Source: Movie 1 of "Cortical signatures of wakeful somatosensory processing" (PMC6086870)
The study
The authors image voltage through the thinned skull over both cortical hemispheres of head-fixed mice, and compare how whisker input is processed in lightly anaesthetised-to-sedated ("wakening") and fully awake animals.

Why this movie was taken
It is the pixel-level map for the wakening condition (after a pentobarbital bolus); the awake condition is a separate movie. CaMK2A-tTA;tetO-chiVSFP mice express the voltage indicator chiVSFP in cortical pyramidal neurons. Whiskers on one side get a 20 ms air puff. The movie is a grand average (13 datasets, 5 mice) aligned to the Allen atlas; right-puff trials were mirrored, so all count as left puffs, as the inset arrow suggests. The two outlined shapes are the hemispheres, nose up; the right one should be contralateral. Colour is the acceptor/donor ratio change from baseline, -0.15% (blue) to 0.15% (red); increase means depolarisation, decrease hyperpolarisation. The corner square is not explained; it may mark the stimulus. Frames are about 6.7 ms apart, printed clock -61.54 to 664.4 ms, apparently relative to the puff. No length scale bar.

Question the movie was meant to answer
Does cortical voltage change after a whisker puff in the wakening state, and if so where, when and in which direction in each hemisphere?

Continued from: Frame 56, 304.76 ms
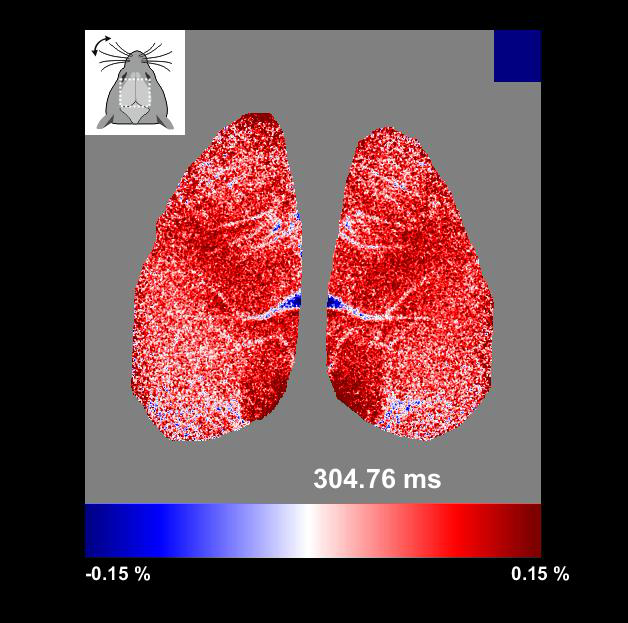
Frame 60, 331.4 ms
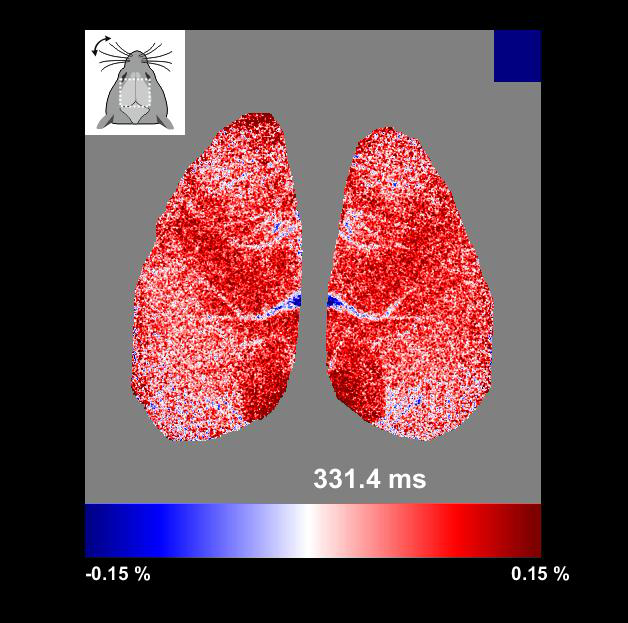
The depolarised plateau is starting to give way almost everywhere at once. Between about 311 and 331 ms, pyramidal neurons in somatosensory, medial parietal and frontal cortex all slip by a similar small amount, roughly 0.01-0.015%, on both sides, although all remain clearly above baseline. Anterior somatosensory cortex is still highest at about 0.09%; the left barrel field, recruited last and least, is lowest of the somatosensory areas at about 0.05%. Posterior visual cortex loses a little too. Such an even loss would fit recurrent excitation weakening across a shared corticothalamic state, or arousal-related input ebbing, better than one region dropping out. Nothing resembles the abrupt collapse after the first response, so strong, synchronised inhibition is unlikely here.

Posteromedial cortex stops rising and perhaps eases from its maximum near 311 to 318 ms. Its straight lateral border stays fixed as the amplitude varies. An areal boundary would also be fixed, but such a straight edge on both sides makes differing imaging fields, mirrored in the average, a likely explanation, so this area's excess remains poor evidence for extra depolarisation.

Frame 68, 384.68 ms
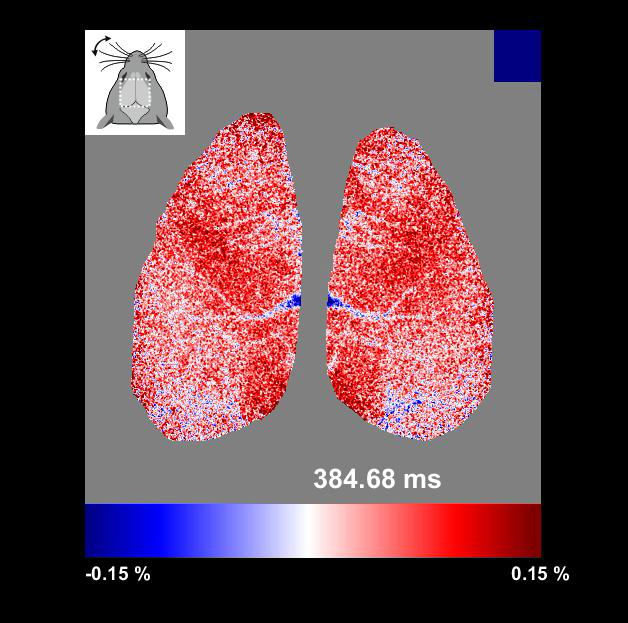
The second depolarisation is now decaying slowly in all areas, leaving its highest values in anterior somatosensory cortex of both hemispheres. Over 53 ms, parietal, posteromedial and barrel cortex lose roughly a quarter of their signal or more, whereas pyramidal neurons in anterior somatosensory and frontolateral cortex lose only about a tenth, at roughly mirrored sites. Frontal cortex continues the decline that began near 311 ms on both sides; only the extreme right tip flickers without a clear trend. Posterior visual cortex falls by up to a half to weakly positive values, with scattered negative pixels on the right that are too sparse and vein-like to call hyperpolarisation.

This gradual fall fits recurrent corticothalamic excitation running down through synaptic depression or adaptation currents, or arousal-related input ebbing; it needs no synchronised inhibitory volley. Persistence in anterior sensorimotor areas could reflect stronger local recurrence or continued whisker or orofacial movement.

The posteromedial signal falls along with the visual cortex beside it, so the straight step between them remains almost unchanged, while some vein-like branches lose contrast. A shared blood or movement contribution there remains possible.

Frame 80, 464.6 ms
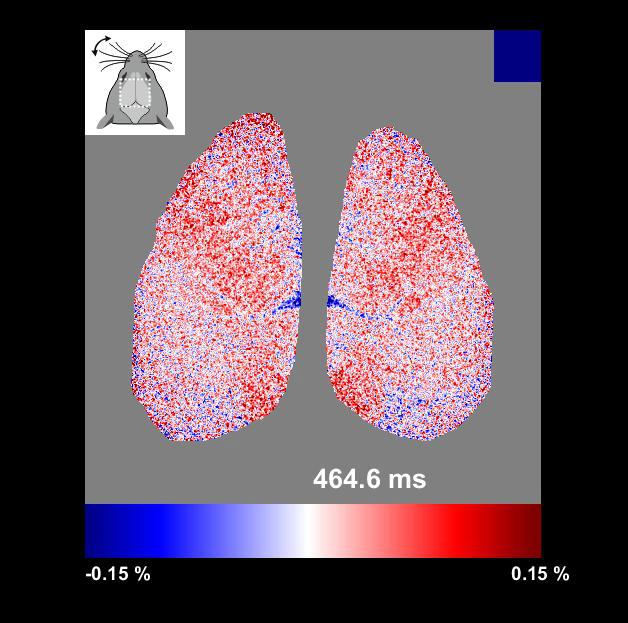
The second depolarisation is now running out in both hemispheres together. Pyramidal neurons of anterior somatosensory cortex, which had held out longest, fall to weakly positive values, from about 0.08% at 385 ms to 0.035% by 451 ms, and then hold that level for a few frames. Counting from its start near 311 ms, this decay takes far longer than the collapse after the first response and is also slower than the build-up of this phase. It fits a shared corticothalamic Up-like state ending as recurrent excitation drops below what sustains it, through adaptation or synaptic depression; single-trial states ending at different times would also look gradual in this average. Waning arousal or whisker movement remains possible.

No broad hyperpolarisation follows, unlike after the first response, so strong synchronised inhibition seems unnecessary. Posterior visual cortex has come down to about baseline, with a few negative patches on the right beside vein-like features.

Posteromedial cortex fades too, but stays higher than the visual cortex beside it, and the straight border between them persists. The main midline vein remains strongly negative and weakens less over this interval. Its signal was clipped by the scale earlier, however, so their timing cannot decide whether they share one blood or movement source.

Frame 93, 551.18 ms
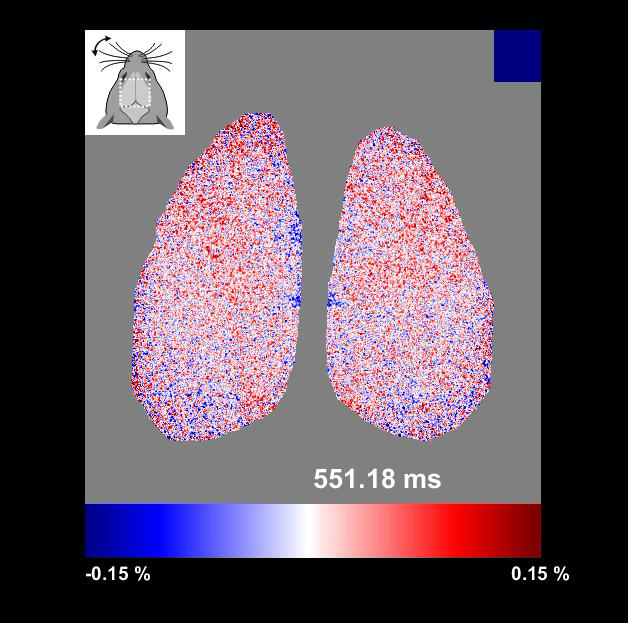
The pyramidal neurons of both hemispheres are drifting back toward baseline, leaving a weak depolarised tail over frontal and sensorimotor cortex. Over about 87 ms anterior somatosensory cortex loses nearly half of an already small signal, from about 0.036% to 0.020%, nearly symmetrically; most of this goes by about 515 ms, and the rest then stays almost steady. Recurrent excitation probably continues to run down, or the remaining single-trial depolarised states end at different times; fading arousal or whisker movement would look similar. Frontolateral cortex, among the last areas to leave hyperpolarisation, thus keeps some of the latest depolarisation.

Posterior visual cortex stays closest to baseline, with patchy, slightly negative values on both sides. The right patch is most distinct near 511 ms and then becomes more diffuse, so sustained local inhibition is not established.

Posteromedial cortex loses only about a third to a half of its remaining excess, and its straight border weakens but can still be traced. The main midline vein weakens gradually over the same interval and by a similar fraction on the right. A shared blood or movement contribution therefore remains possible, and this part of the tail should not be counted as voltage.

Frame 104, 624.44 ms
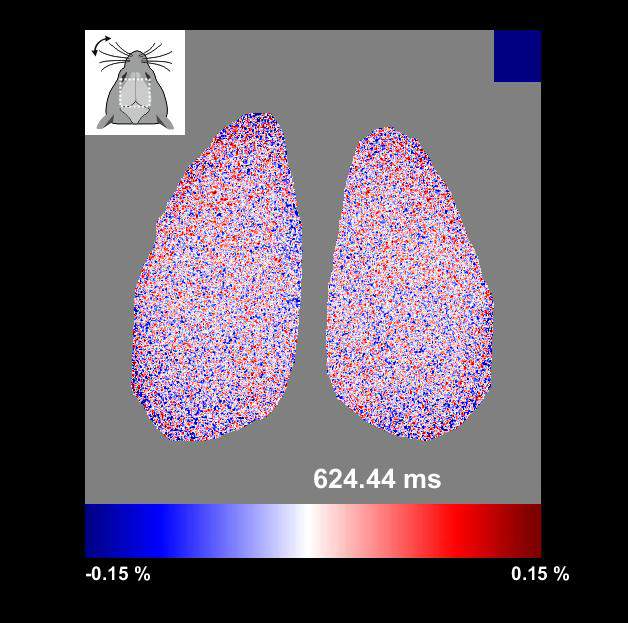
The pyramidal neurons of both hemispheres have essentially returned to their pre-puff baseline, so the puff-locked response is ending. The weak frontal and sensorimotor tail fades mostly between about 551 and 591 ms and nearly together on the two sides; afterwards positive and negative values intermingle, with at most a slight positive bias in frontolateral cortex. This fits the last puff-triggered depolarised states, or residual arousal and whisker movement, dying out. It does not mean the cortex is silent: spontaneous slow activity that has lost its timing to the puff would again cancel in the average.

Visual, retrosplenial and medial frontal cortex dip slightly below baseline on both sides, deepest at about -0.01 to -0.02% near 600 ms, and are already closer to it by the end. The dip is smooth and bilateral, so it is not only pixel noise. A mild late loss of synaptic drive or a slow signal drift could cause it, but at about a tenth to a fifth of the first hyperpolarisation it is no comparable inhibitory phase. The midline vein signal also fades but outlasts the sensorimotor tail, and a faint posteromedial excess lingers, so these leftovers do not follow the sensorimotor voltage response.

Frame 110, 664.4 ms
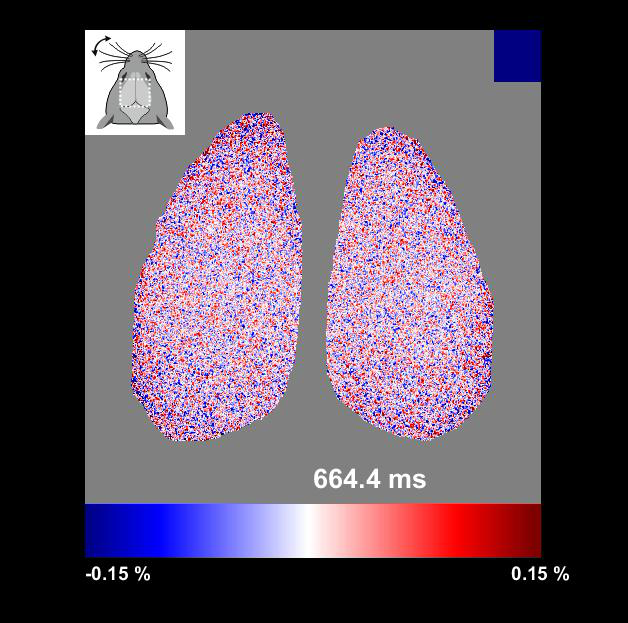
The pyramidal neurons of both hemispheres stay at baseline to the end of the recording. Small positive and negative values intermingle almost everywhere, the slight late dip closes nearly completely on both sides, and no new area emerges. The dip's return without a rebound gives no sign of a separate strong inhibitory phase, and slow drift could explain it as well. The main midline vein signal is now indistinct.

The puff-locked response therefore lasts roughly 600 ms in this wakening state: brief depolarisation of right barrel cortex with weaker, later left activation; hyperpolarisation, deepest on the right but bilateral; then a slow, broad second depolarisation that starts medially on both sides and that left lateral cortex joins late, without its barrel field fully matching the right. The speed of the first part fits a thalamocortical volley followed by inhibition or disfacilitation, and the rest recurrent network activity, probably Up-like states, although arousal or whisker movement remains possible. The average cannot identify these mechanisms, and medial amplitudes near the veins and the straight border remain the least trustworthy as voltage.

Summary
Whisker input normally crosses the midline in the brainstem and reaches contralateral barrel cortex through the thalamus. Here chiVSFP reported the resulting population voltage of pyramidal neurons. Both hemispheres were at baseline until about 18 ms. A focus appeared in right barrel cortex at 25 ms and was near the top of the scale by 31.7 ms; excitation then spread medially and toward frontomedial cortex, while the left hemisphere depolarised more weakly and peaked near 45 ms. The right focus had fallen to about 0.04% by 52 ms. From 58 ms frontal and lateral cortex became hyperpolarised, most deeply on the right, with the lateral trough at about 85-92 ms. Recovery began medially at about that time; right lateral cortex crossed baseline near 130 ms, and frontolateral cortex near 180 ms. A slow second depolarisation started medially on both sides from about 110-120 ms, spread laterally with the right leading, was bilateral by 265 ms, peaked near 300 ms, declined from about 311 ms and faded by about 600 ms. The sequence fits a thalamocortical volley, then inhibition or loss of excitatory drive, then recurrent, possibly Up-like activity. These mechanisms are inferred, and arousal or whisker movement could contribute to the last phase.

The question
Yes, cortical voltage changes in the wakening state, and the movie answers where, when and in which direction clearly at the level of broad regions. The right hemisphere depolarises first and focally (25-45 ms); the left follows more weakly and diffusely (32-52 ms). Both then hyperpolarise, mainly in frontal and lateral cortex (from 58 ms to about 130 ms laterally and 180 ms frontolaterally), more deeply on the right, and both depolarise broadly (about 120-550 ms) before returning to baseline (600-664 ms). In the paper's companion awake movie the right barrel field does not hyperpolarise and is still near 0.09% at 78-112 ms, so its hyperpolarisation goes with the wakening condition. The answer is only partial for exact amplitudes, because the scale saturates, and for medial cortex, where vein-like branches and a straight border point to non-voltage signal. An average also shows neither variability between animals nor statistical significance.

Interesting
Frontal cortex hyperpolarises about as deeply as barrel cortex although the puff excited it far less (anterior frontal peak about 0.03%, frontomedial patch about 0.07%, barrel at the top of the scale). Frontolateral cortex also hyperpolarises, less deeply, in the awake movie, so that part does not require sedation; in trained awake mice, whisker deflection transiently suppresses orofacial sensorimotor cortex [PMC8285666]. I am confident of the pattern, less of the cause. Whole-cell recordings there could separate inhibitory conductance from lost excitation, with barrel cortex silenced in some trials.

The second depolarisation spreads laterally with a right bias. Left anterior somatosensory cortex matches the right by 265 ms, but the left barrel field stays about a quarter lower (0.064% against 0.086%). Callosal coupling could recruit the left, but so could arousal or whisking. I am fairly sure of the order, unsure of the route. Silencing callosal axons while filming whiskers and pupils would test this, and single-trial analysis could reveal Up-like states.

A medial parietal or somatosensory area keeps its first depolarisation longest and leaves hyperpolarisation early, on both sides. It may be a bilaterally coupled hub or simply receive less inhibition. My confidence is moderate, given nearby vein signal; a still larger medial and posteromedial rise with similar vein-like branches appears at about the same time in the awake movie, which would also fit movement or arousal. Local electrode recordings, and imaging mice with a voltage-insensitive FRET control, would help.

